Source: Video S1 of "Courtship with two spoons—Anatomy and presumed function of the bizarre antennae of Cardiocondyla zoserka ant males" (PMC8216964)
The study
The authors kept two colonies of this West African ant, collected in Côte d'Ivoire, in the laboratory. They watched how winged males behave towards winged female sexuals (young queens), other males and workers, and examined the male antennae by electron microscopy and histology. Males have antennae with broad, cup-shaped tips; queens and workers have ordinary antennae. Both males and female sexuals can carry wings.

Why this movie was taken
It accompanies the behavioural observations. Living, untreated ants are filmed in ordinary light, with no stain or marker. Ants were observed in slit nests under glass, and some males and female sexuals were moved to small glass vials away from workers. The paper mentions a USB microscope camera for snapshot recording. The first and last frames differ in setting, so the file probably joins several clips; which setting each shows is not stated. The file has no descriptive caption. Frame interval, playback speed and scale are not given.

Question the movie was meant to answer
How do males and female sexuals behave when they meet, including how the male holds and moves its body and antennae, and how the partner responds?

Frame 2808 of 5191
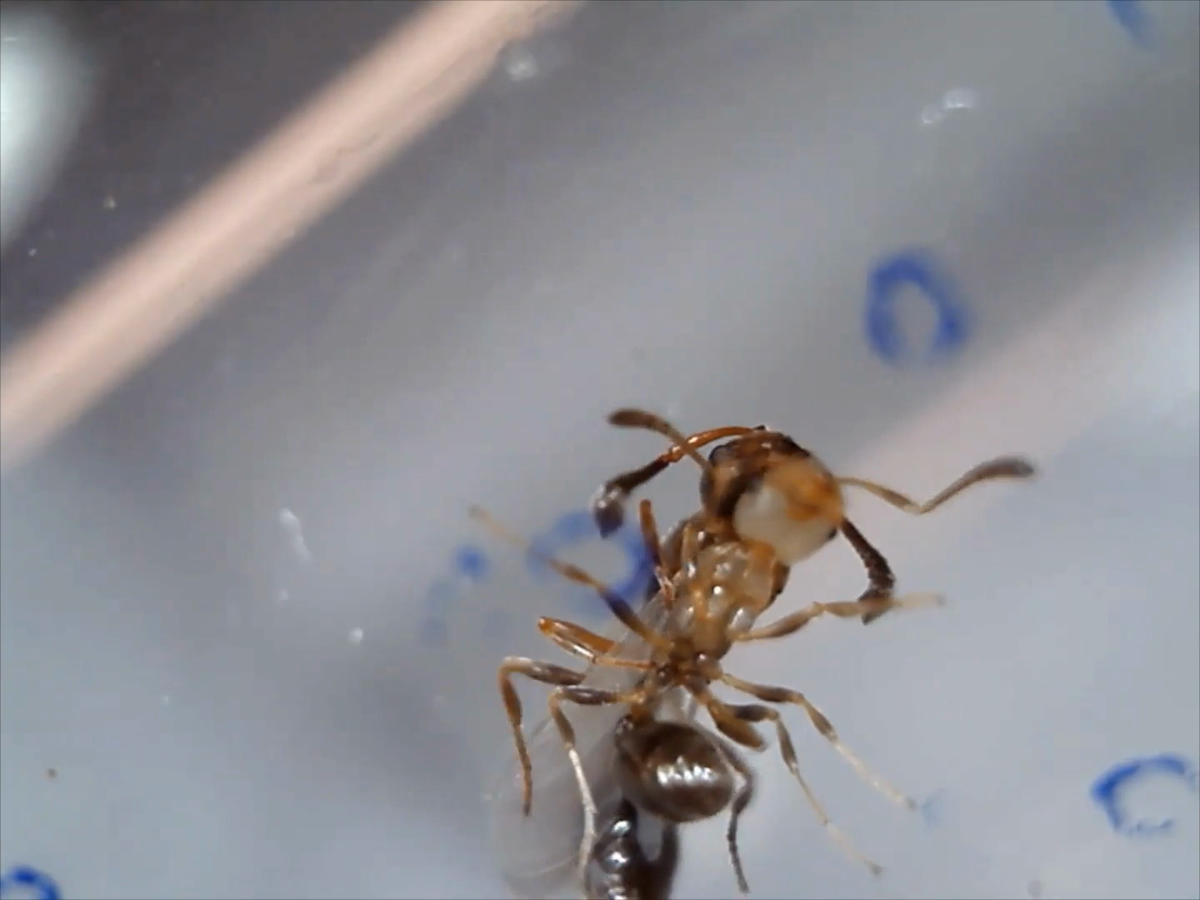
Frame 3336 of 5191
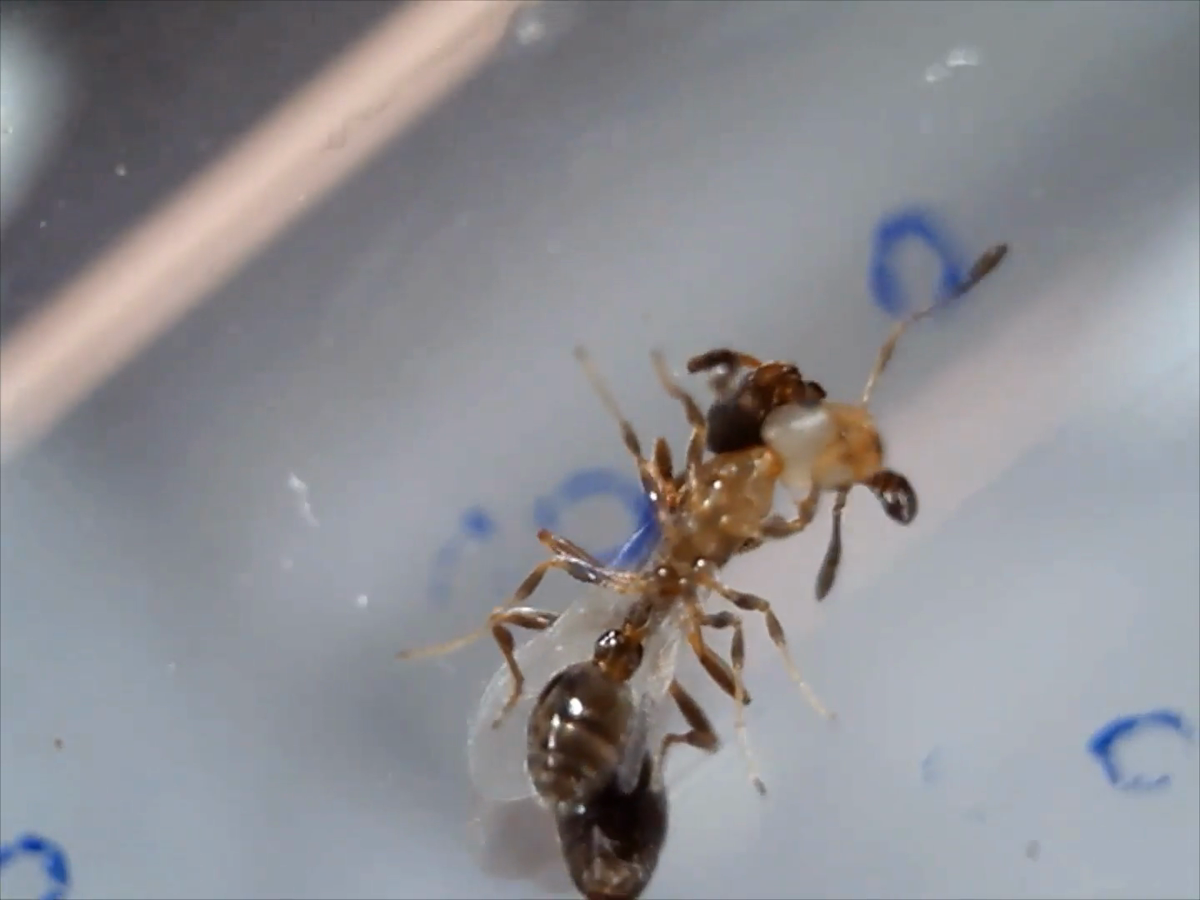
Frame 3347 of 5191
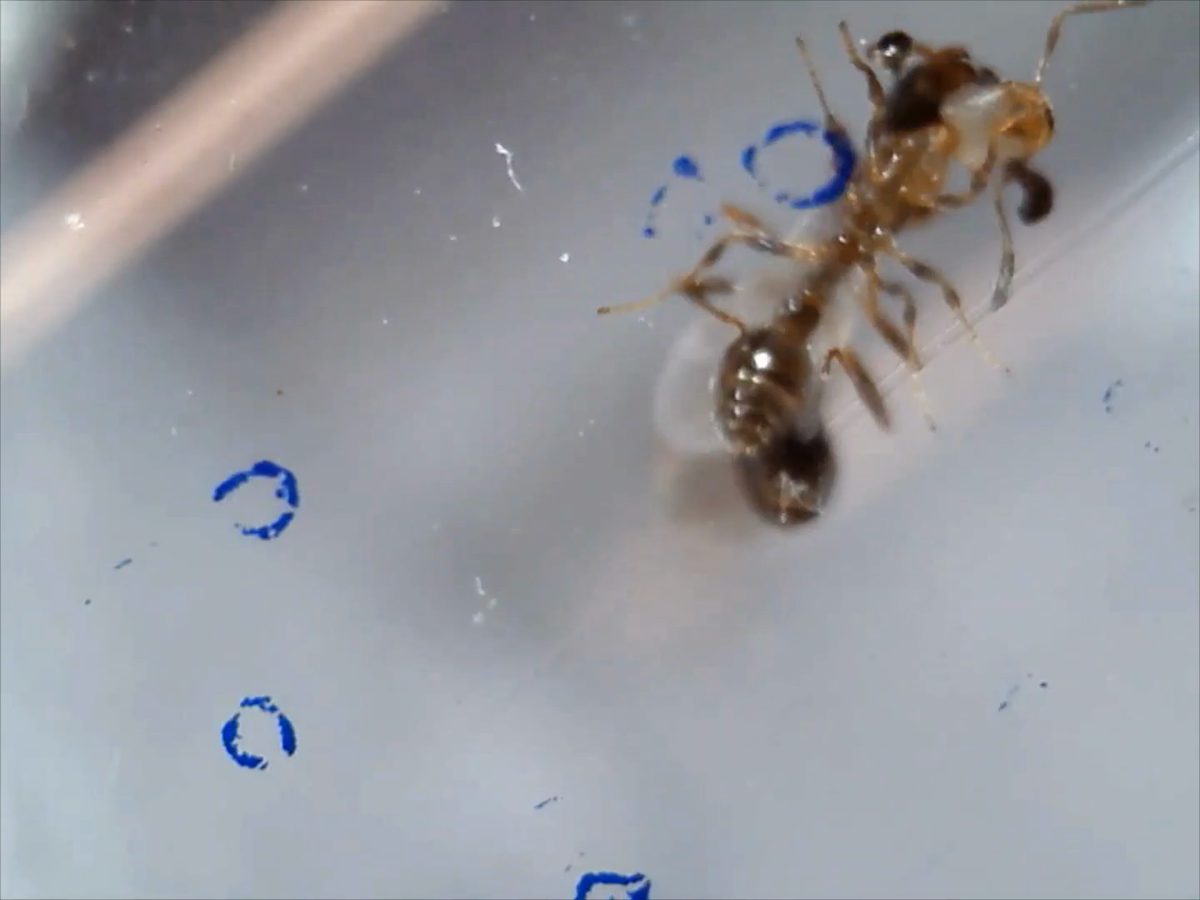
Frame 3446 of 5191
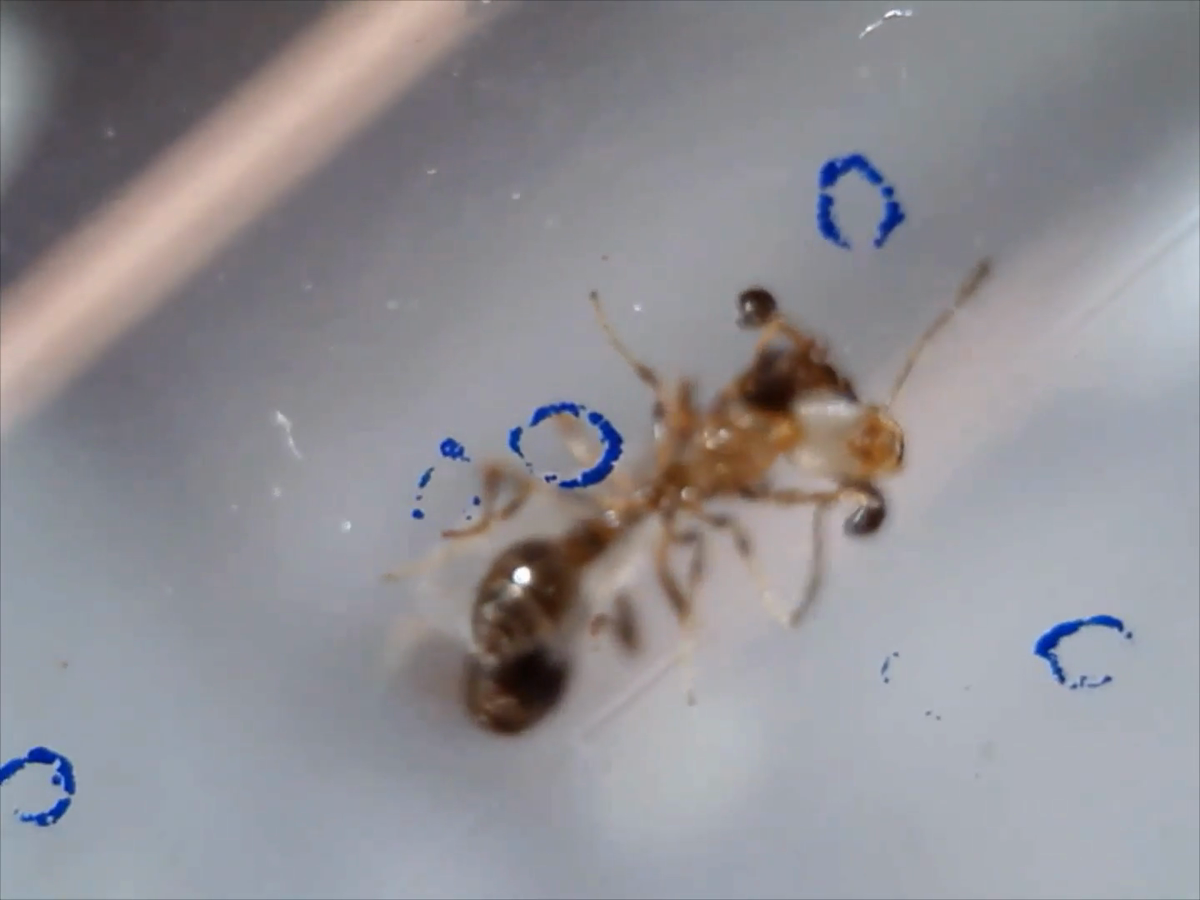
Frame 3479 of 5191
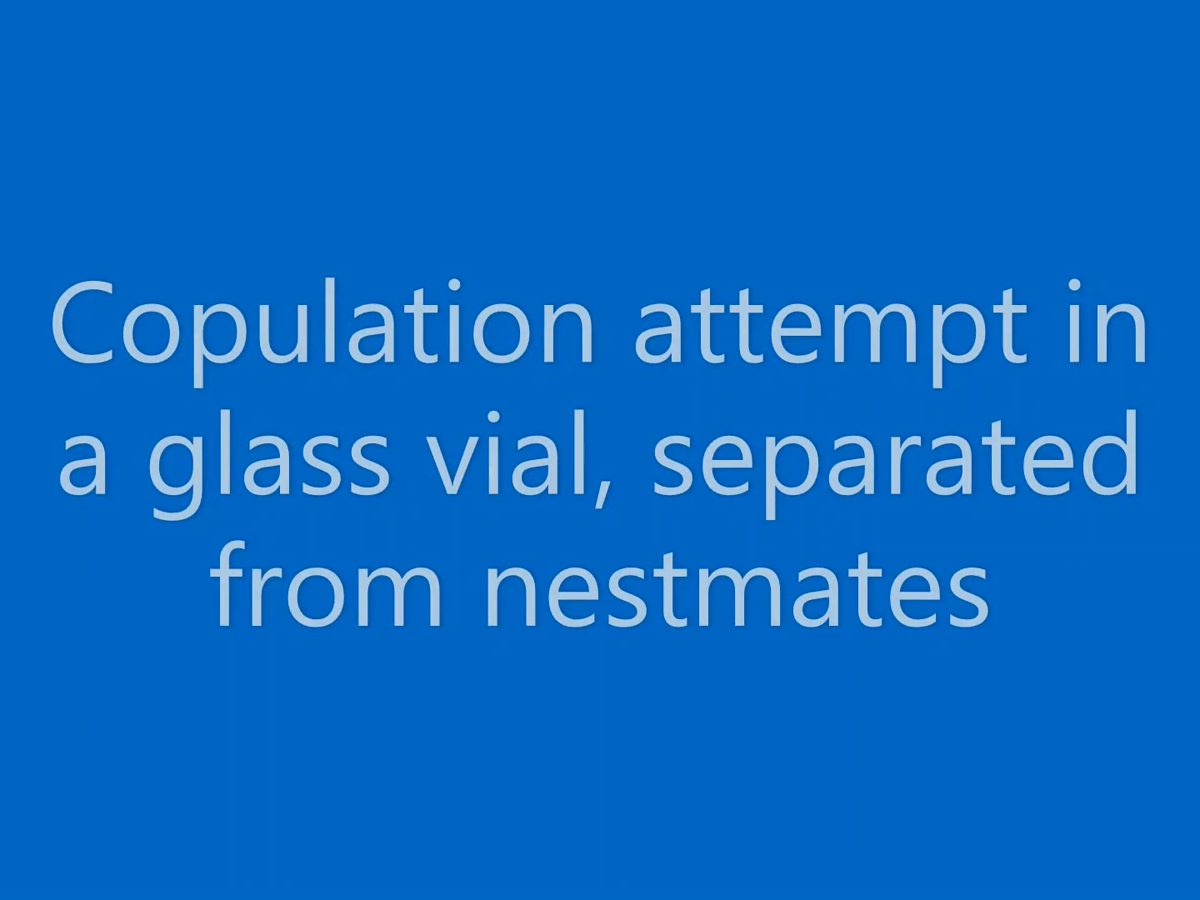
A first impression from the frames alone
Her slender antennae drop out of view while his cups close in beside her head during genital contact. At frame 2564, just as genital contact begins, both cups flank the female's head and no slender antenna projects in front of it. At 4310, 4590-4601 and 4892, also in or at the edge of contact, the male's antennae are drawn in tightly and again no freely extended female antenna is evident. Between contacts his scapes often arch wide (3437, 4747), and in clip 2 her antennae are stretched out before and after (2419, 2855, 3146). This suggests a linked sequence in which the cups receive or cover her antennae at the moment of coupling. Secretion delivery, tactile stimulation or blocking of her senses are possible uses. The notes describe cups and contacts separately but do not test this coupling. Her antennae are also often hard to see outside contacts in clip 3, so the link is not exclusive and overlap in depth could mimic it.

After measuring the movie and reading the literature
Young queen's antennae fold back in one mating
In one of four filmed mating contacts a young queen ant swept her antennae back as the male bent his abdomen onto hers; in none of the four can her antennae be seen entering his cup-shaped antennal tips, and the other three do not show the same sequence.

Males of this ant carry cup-tipped, glandular antennae. The first reader proposed that the cups receive or cover the young queen's antennae at genital contact. The test that would settle it, both antennal tips resolved against both cups over several contacts, cannot be run on this movie. Scoring was by eye, unblinded, at every ninth frame.

An antennal fold locked to the onset of contact is seen in 1 of 4 contact bouts. In the first vial clip the female has at least one antenna free in all 112 sampled frames before the bout. At 2548 the male bends his gaster across; at 2557 one antenna sweeps back, and at 2566-2611 none points forward. One is out again at 2620-2629, before he lets go. Forward antennae are absent in 6 of 11 contact frames and 4 of 201 others (p = 0.038; 0.028 with ambiguous frames counted as absent). That is one event.

In this bout one antenna is visible outside the cups at 2566-2602, although its club abuts a cup at 2575-2584 and the other antenna is mostly unresolved. Brief touch of one tip is therefore possible. Cups beside the head are not special to contact: they are there at 2494-2539 with both her antennae extended.

The second vial clip does not repeat the sequence. No antenna can be made out in any of 61 sampled frames before the first contact, nor in the 15 between contacts 1 and 2. During contact 3 at least one is visible in 8-10 of 12 frames. Antennae are out of view in 26 of 37 contact frames and 76 of 117 others (p = 0.44; 0.36 with ambiguous frames counted as hidden). Out of view is not proof of folded, since her head is seen from below and often blurred. Against my reading, her antennae reappear just as contact 2 ends, and motion around her head rises slightly in contacts 2 and 3. Hand-read cup distances in contact 1 overlap those before it.

The source paper already describes cups held near the head, females with antennae extended or appressed, one case of antennal tips touching cups, and genital contact with reluctant females (Figure 1). It gives no timing. Related wasps have glandular antennal contact and a lowered-head receptivity posture.

Conclusion: known antennal postures, which once changed in step with a male's probe. Their cause is untested. Receipt, covering or blocking by the cups is not supported: 0 of 4 bouts show it. A permissive role for retraction is unproven, since 2 of 4 bouts start with antennae out.

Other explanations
1. Cups receive or cover her antennae at coupling (first reader). Seen: tip inside a cup in 0 of 4 bouts. For: one bout with both events together; a club abutting a cup at 2575-2584; glands and one antennal-tip contact case in the paper. Against: antenna outside the cups in that bout; antennae hidden long before contacts 1 and 2; visible in most of contact 3. Not refuted for the unresolved antenna. About 8%.
2. Retraction is a permissive posture. For: once contact is under way few antennae point forward; 112 frames with antennae out and no contact; contact 2 ends as antennae return. Against: contact bouts begin with antennae out in 2 of 4 (2548, 4852); 76 or more apart frames with none visible; one reappears during contact at 2620-2629; the paper calls females reluctant. About 12%.
3. Head bending or struggle sweeps or foreshortens the antennae. For: head strongly bent at 2584-2611. Against: the backward sweep begins at 2557-2566 before the strongest bend. This could be the cause of the single fold within the best explanation; not tested.
4. Occlusion or focus alone. For: in the second clip her head is seen from below and often blurred, so 'not visible' is not proof of 'folded'. Against: the sweep at 2548-2566 is seen directly. About 10% as the whole account.

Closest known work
Nearest: PMC8216964 (opened, the source). Same animals and posture elements; it lacks timing. What is left as new is only the timing of one fold in one bout.
PMC4709611 (opened in passages, Leptopilina): glandular male antennomeres are brought into contact with the female antennae and contact is needed for receptiveness; here such contact is not seen.
PMC4633539 (opened in passages, Lariophagus): stroking bends the female antennae; she signals receptivity by lowering the head and opening the genital orifice. Similar in linking head posture to copulation; different group.
PMC2927921 (opened in passages, Diplazontinae): male coiling around female antennae with tyloids; a true grasp, not seen here.
PMC3066177 (Cardiocondyla obscurior): found in search, not opened. The other searches gave no report of a contact-locked antennal fold in Cardiocondyla; only the openly licensed literature was reachable.

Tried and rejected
Both antennae enclosed by cups in the clear bout: rejected for the antenna that is visible; undecided for the other. Contact-specific cup closeness: hand-read distances overlap, contact 1 only. Contact-specific motion around the head: small and inconsistent, confounded by head movement. Automatic head tracking in the first vial clip: failed, scored by eye. First scoring of the second clip: partly by range, replaced by a frame check. Nest clip: no genital contact resolved in the sampled frames, so not a test.

